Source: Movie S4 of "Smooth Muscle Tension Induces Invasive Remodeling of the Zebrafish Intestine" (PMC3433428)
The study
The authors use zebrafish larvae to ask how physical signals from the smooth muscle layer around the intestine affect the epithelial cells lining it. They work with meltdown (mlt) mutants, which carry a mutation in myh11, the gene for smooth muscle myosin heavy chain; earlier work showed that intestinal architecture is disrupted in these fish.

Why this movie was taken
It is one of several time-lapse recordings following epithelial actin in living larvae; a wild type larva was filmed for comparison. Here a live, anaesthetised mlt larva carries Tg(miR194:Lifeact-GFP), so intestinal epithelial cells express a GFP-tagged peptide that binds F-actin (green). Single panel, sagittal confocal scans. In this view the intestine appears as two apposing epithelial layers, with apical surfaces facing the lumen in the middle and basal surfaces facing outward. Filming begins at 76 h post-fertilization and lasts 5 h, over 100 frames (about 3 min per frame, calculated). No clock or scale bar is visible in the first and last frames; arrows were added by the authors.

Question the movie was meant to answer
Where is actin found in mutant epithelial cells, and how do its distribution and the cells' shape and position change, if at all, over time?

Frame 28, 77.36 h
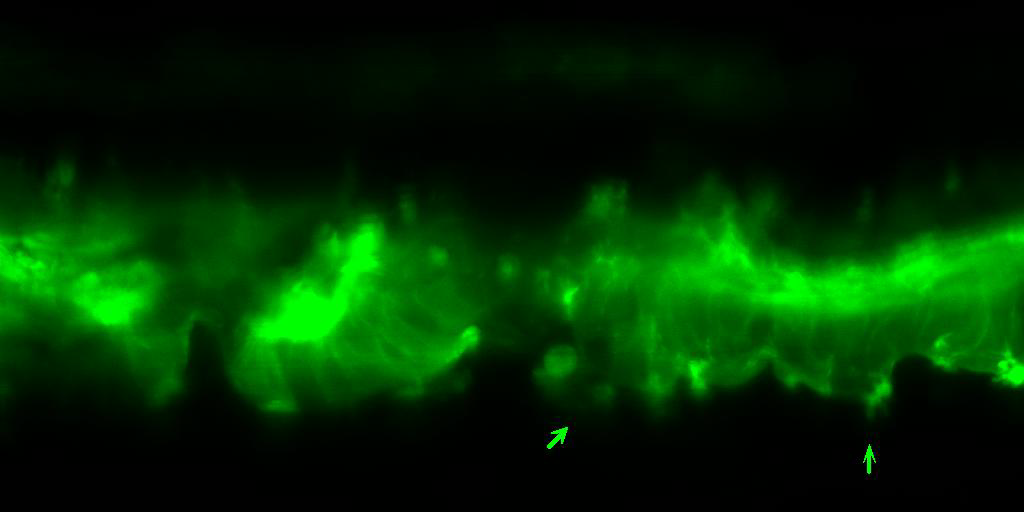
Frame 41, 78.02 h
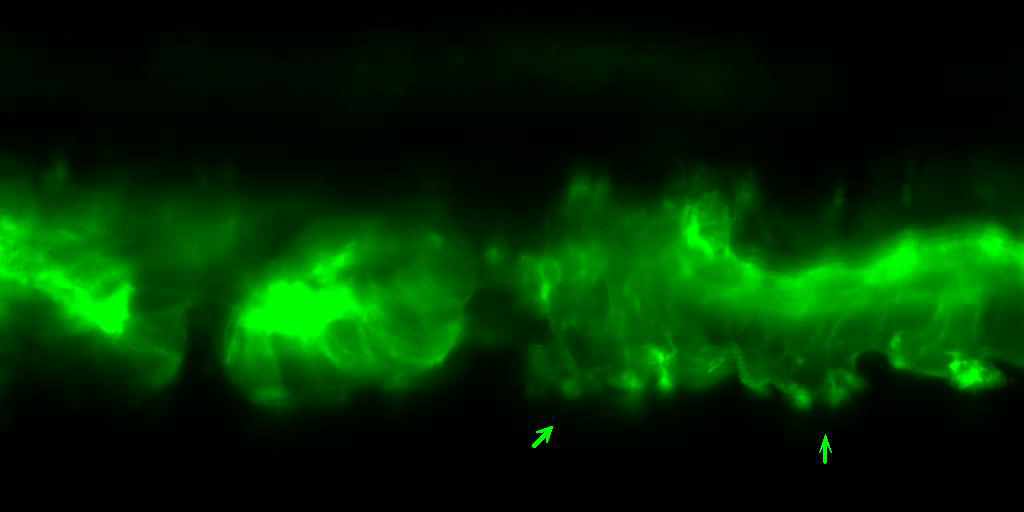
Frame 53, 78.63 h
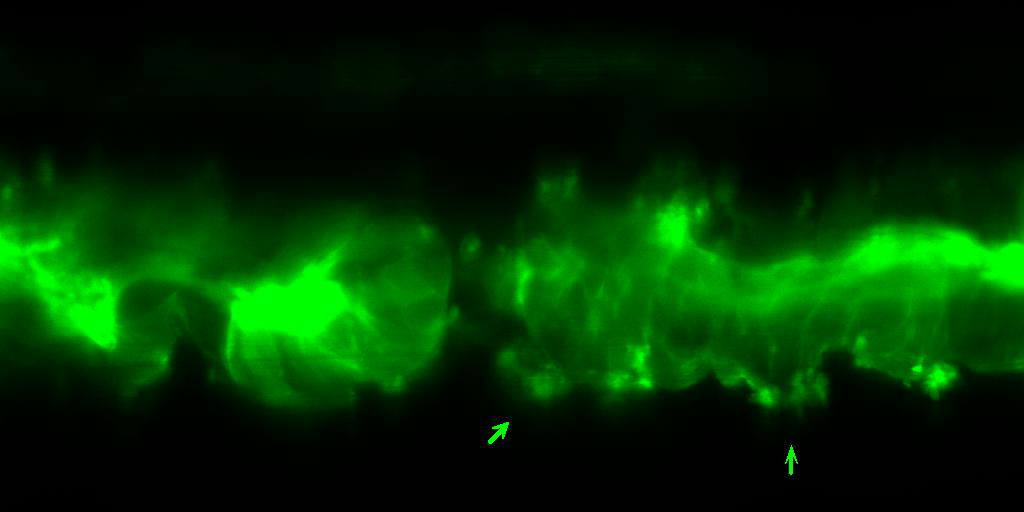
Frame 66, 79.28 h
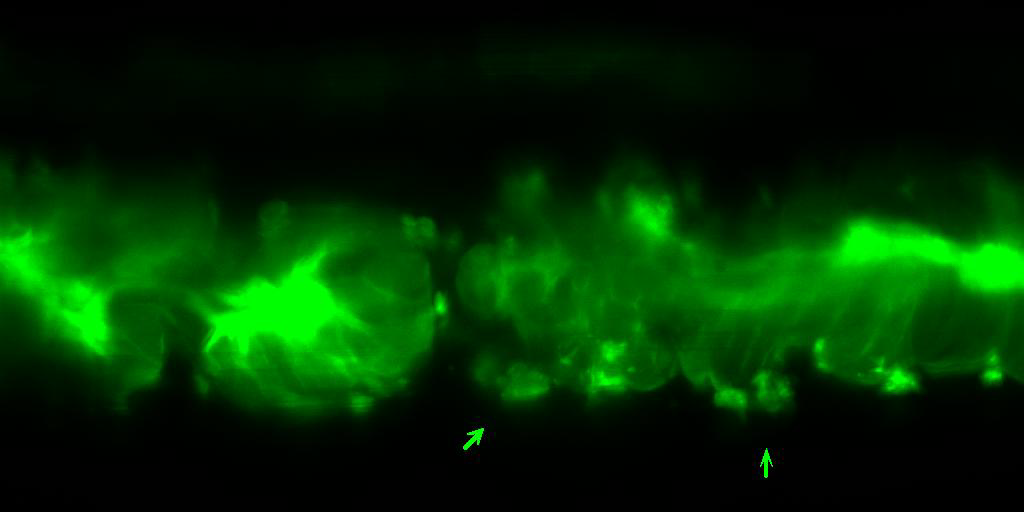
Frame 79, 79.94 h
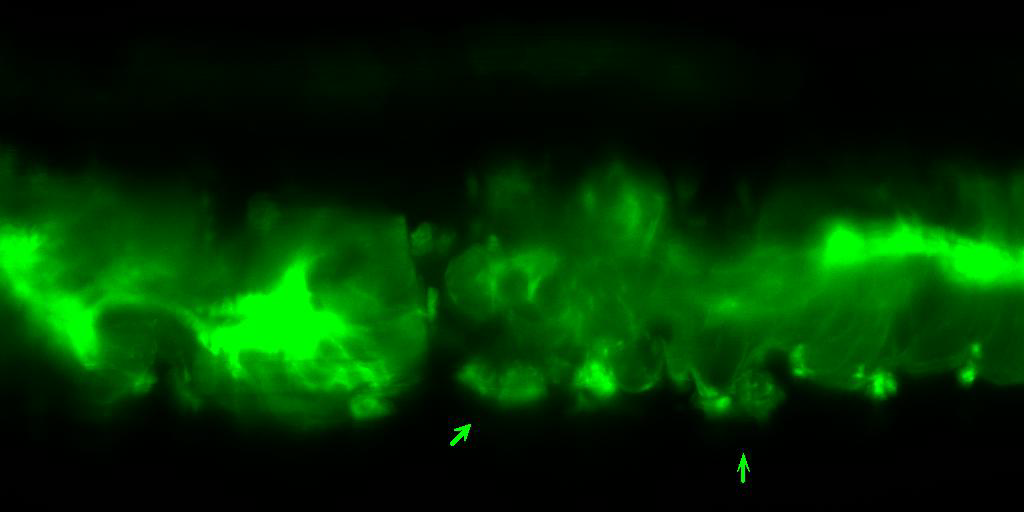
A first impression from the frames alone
Lateral cortices tilt progressively, so cell bases shift toward the gap relative to their apices. Seen: lateral Lifeact strands are close to upright at 76-76.7 h, lean by about 78 h and become long, curved and strongly slanted by 79.3-81.0 h, with basal ends nearer the gap than apical ends. The notes use these strands only as a focus check. Inference: the bases are being dragged or pushed along the gut faster than the apices. That fits a pull from the basal side (overactive muscle, or basal traction through the protrusions) better than purely apical contraction. It would be a mechanical input distinct from simple compression. Rotation of the gut in the section could also make strands look slanted.

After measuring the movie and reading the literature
One gut-lining patch leans, neighbours do not
In one of three neighbouring patches of gut lining followed in a single mutant fish, the cells' side walls come to lean by roughly 15 to 30 degrees in the image, mostly within about an hour; what causes it, and whether the slice through the tissue simply changed, is untested.

What cannot be tested comes first: this is one optical plane of one larva with only actin labelled, so neither the cause nor the third dimension can be checked.

I followed three neighbouring patches of epithelium near and beyond the upright arrow. One of the three, between two basal actin clusters, leans increasingly, as does the single dark-cell border beside it. The border goes from about 0 to 29 degrees. Shear alignment, which responded correctly to an artificial shear, goes from 6 to 32. Ridge orientation rises less, from 24-29 to 40-44 degrees. Most of the rise falls between about 78.7 and 79.9 h, followed by a plateau. The line joining the two clusters keeps its angle and length, so simple rotation in the image does not explain it, and the notochord region hardly moves.

Much goes against the wider finding. The patch left of the first cluster becomes irregularly more upright and the patch to the right has no trend. Strands at the right edge already slant in frame 1. A structure-tensor measure of the same patch did not rise, probably because tissue edges contaminate it. The border's lower end passes the second cluster although the clusters keep their spacing, so it may not be the same border throughout.

The claim that bases move faster is weaker still. Two back-tracked band features lag the clusters, but two mid-height strand features run ahead of them, and forward tracks differ by only 0-26 pixels. Bases also led the band features at frames 20-46, before the measured lean rose.

Other movies do not settle it. In fixed windows, lean changed by at least 25 degrees in 6 of 18 windows of the early mutant movie and 1 of 18 in wild type, a threshold chosen afterwards. The mutant changes go both ways. Some early mutant cells slant before bright clusters form there, at an age when the paper reports no contraction; that movie has no muscle label.

My reading is local shear or folding during remodelling, driver unknown, about 0.45. The apical edge arching and band fading beside the patch fit this. A changing section is nearly as likely, about 0.4. Basal drag specifically is about 0.1.

The paper reports that muscle tone disrupts gut architecture; I found no lean in the text read or in Figures 2, 3, 6 and 7. What is new is one small measured lean, not a mechanism.

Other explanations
1. Basal drag by muscle or protrusions (first reader). For: C1 and C2 outrun the band features. Against: mid-height back-tracks outrun C1 and C2; 2 of 3 patches with clusters nearby do not tilt; the basal lead precedes the lean; S3 cells slant before clusters. About 0.1.
2. Apical folding or recoil. For: the arch and fading coincide with the lean. Against: band features are edges of a near-saturated band, not material points. About 0.2, within the best explanation.
3. Passive bunching along the gut. For: the whole right-hand gut slides. Against: no muscle channel. About 0.15, within the best explanation.
4. Section change, oblique cut or new cells entering. For: single plane, rising apparent height, changing band, and the border passing C2 while C1-C2 spacing is fixed. Against: both clusters stay in view with constant spacing and chord. About 0.4.
5. Pure in-plane rotation or stage drift: rejected.
6. Bleaching or display scaling: mean signal steady, about 0.05; saturation limits apical tracking.

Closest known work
Nearest opened: PMC3433428, same movie and mutant; muscle tone disrupts gut architecture. What is left as new is only a lean measured in one patch of one larva. PMC4892660 (opened by keyword): other myh11 alleles, irregular contour, low-level tonic contraction; no tilt found. PMC9187723 (opened by keyword): tissue-scale surface forces fold fly epithelium without needing cell wedging; different tissue, apical driver. PMC11586522 (opened, no match for tilt, skew or slant): abstract says viscous shear elongates lateral membranes. PMC9081377: not opened, abstract only.

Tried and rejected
Structure tensor: against a rise in C1-C2, but edge-contaminated; disclosed, not used. In-plane rotation and stage drift: rejected by chord and notochord. General progressive tilt along the gut: rejected, 1 of 3 patches. Clean absence in S3: not claimable, fixed windows changed both ways. A secure base-apex displacement: not obtained, tracks conflict.

